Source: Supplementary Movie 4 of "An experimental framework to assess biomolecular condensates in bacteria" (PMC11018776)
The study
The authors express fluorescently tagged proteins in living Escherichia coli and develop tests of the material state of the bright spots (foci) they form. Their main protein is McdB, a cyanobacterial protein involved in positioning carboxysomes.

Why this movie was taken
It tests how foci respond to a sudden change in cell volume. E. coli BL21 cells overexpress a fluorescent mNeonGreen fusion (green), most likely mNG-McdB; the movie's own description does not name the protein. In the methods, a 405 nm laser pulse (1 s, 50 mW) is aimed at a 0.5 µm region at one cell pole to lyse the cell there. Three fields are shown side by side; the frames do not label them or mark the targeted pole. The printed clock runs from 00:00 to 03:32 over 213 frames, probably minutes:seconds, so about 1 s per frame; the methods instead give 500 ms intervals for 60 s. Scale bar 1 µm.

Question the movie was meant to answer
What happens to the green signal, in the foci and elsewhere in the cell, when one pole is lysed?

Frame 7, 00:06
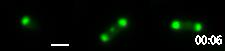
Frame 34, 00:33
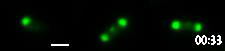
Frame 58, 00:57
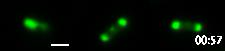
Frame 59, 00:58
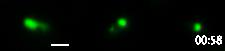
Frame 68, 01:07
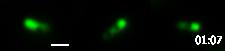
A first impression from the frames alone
Visible fluorescence grows long after the pulse with no obvious source. Before the pulse this focus is the smaller and dimmer one, and its core does not look fully saturated. By about 00:48 it is clearly longer, wider and brighter, and a new far patch has appeared. A focus that only dissolved or spread should conserve fluorophore, so it should get dimmer as it gets larger. The notes treat the change as loosening but do not address this mismatch. Possible explanations: the dense phase was dim through self-quenching, inner filtering or pH and brightened on loosening; fluorophores returned from a dark state; unseen protein came back from the targeted side; or the end of a tilted, depressurised cell settled into the focal plane. Display clipping and contrast scaling prevent a firm protein budget.

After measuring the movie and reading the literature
Lysed cells' remaining glow rises about twofold
After a laser bursts one end of a bacterium, the green spot at the other end spreads and the cell's displayed light rises 1.9- to 2.6-fold in 3 of 3 cells shown, more than spreading or clipping of that spot can explain, although a changing display scale or focus could.

The tests that would settle the cause, raw camera counts, a z-stack and fluorescence lifetime, cannot be run on this compressed, display-scaled movie. What follows is about displayed light in three cells of one movie.

When a laser destroys one end of an E. coli cell carrying McdB condensates, the focus at the other end spreads. Spreading alone should leave the cell's light unchanged or falling. The reader saw the left cell brighten instead. The pixels confirm it in 3 of 3 cells: after the drop at the pulse, displayed light rises 2.64-, 1.88- and 1.86-fold. The long wait and abrupt onset, 28 frames after the pulse, is seen in the left cell only. No cell ends clearly above its pre-pulse total (0.88, 1.06, 0.70).

The reader's main caveat, clipping, is too small. The left surviving focus is essentially unclipped after the pulse; the middle and right ones are clipped, but in simulated spots even twofold clipping hides at most 22% of the light, against the 86% or more needed. Fixed power-law displays do not remove the rise either.

Several measurements go against a real gain in light. After lysis the peak stays near the display limit while the bright area grows, which a changing display gain would produce from a conserved, diluting focus. The left focus brightens about 22% in the pulse frame itself. Others go against a display gain: pre-pulse foci are clipped, and post-pulse maxima wander between 242 and 255 in the left and middle panels, so frames were not simply scaled to their own maximum. Jitter tests are ambiguous. Out-of-focus signal entering view is untested.

Among biological readings, light tracks spread area (r = 0.93-0.99), which suits a dense phase that is dim until dispersed, but equally suits a display gain. A laser-induced dark state suits the two cells that rise at once, but not the delayed left cell, nor the single cI-agg cell in Fig. S1e, which shows no regrowth by eye. In Movie 8, warming raises displayed red in the aggregate control as well as in McdB, so it lends no support.

The paper shows the spread (Movie 4, Fig. S1e) and plots only a condensation coefficient from intensities normalised within each cell, which hides any change in total. A reviewer asked about new synthesis; the reply gave no total intensity. The nearest opened paper besides the source, on lambda holin lysis, describes no such brightening in the passages read.

Seen: a rise in displayed light in 3 of 3 cells. Untested: its cause. I put an imaging cause at about 60% and a dim dense phase at about 15-17%.

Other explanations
1. Clipped foci spreading (the reader's caveat): tested in all 3 cells; too small by the spot model (left about 0-2%, middle up to about 8%, right up to about 22%, against 86-164% needed). Assumes near-Gaussian spots. About 2%.
2. Black-level cut hiding dim protein inside the cell: cannot create the gain, since the late footprint hides at least as much per pixel (inference, not measured). With defocus it is counted in the 20% above.
3. Dim dense phase brightening on dispersal (quenching, pH): for, sum tracks area in 3 of 3, and the left cell's light waits with its spreading. Against, display scaling predicts the same coupling; Fig. 4c,f shows similar cell concentrations before and after focus loss for mCherry-McdB by eye (different tag, slow). No lifetime data. About 17%.
4. Reversible dark state after the 405 nm pulse: for, totals do not clearly exceed pre-pulse in any of 3 cells, and middle and right rise at once. Against, 1 of 3 cells waits 28 frames; signal does not fully return at the targeted half (middle about 6.9k of 11.7k, right 5.5k of 18.5k); cI-agg stills show a drop without recovery. About 11%.
5. Ejected or unseen protein re-entering from the targeted side: for, tail signal appears there; against, no inward-moving source is seen. About 8%.
6. New synthesis or maturation: seconds-scale change in a lysed cell makes it unlikely (inference; authors' reply). About 2%.

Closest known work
Nearest opened: PMC11018776 (the source): same cells, same dispersal. Left as new: only that total displayed light rises in 3 of 3 cells, cause untested. PMC10865782 (opened, passages): polar lysis of E. coli by lambda holin with GFP; same polar rupture, but a membrane protein, no laser and no post-lysis brightening in the passages read. PMC12641978 (opened; my search words had no match): calibration-free concentration measurement in condensates; nothing on brightness change found. PMC5535993 and PMC8514506 (not opened, abstracts only): fluorescent proteins in aggregates; condensate shear relaxation. Eight searches gave no report of a condensate brightening after local lysis; the search covers titles and abstracts of open papers only.

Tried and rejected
Clipping (clip-model fits; camera-pixel simulation): too small in 3 of 3. Fixed gamma. Black level alone (inference). Repeated frames: no identical successive left-panel frames. Exact per-frame maximum or fixed-percentile scaling throughout: contradicted by pre-pulse clipping and by post-pulse maxima of 242-255, but a looser changing gain is not excluded. Jitter as a gain test: ambiguous. Movie 8 as support: rejected, aggregate control rises too. Movies 2 and 3: confounded by growth. Corrected from my first draft: middle and right surviving foci are clipped, and the right focus's lack of a step is weak evidence.

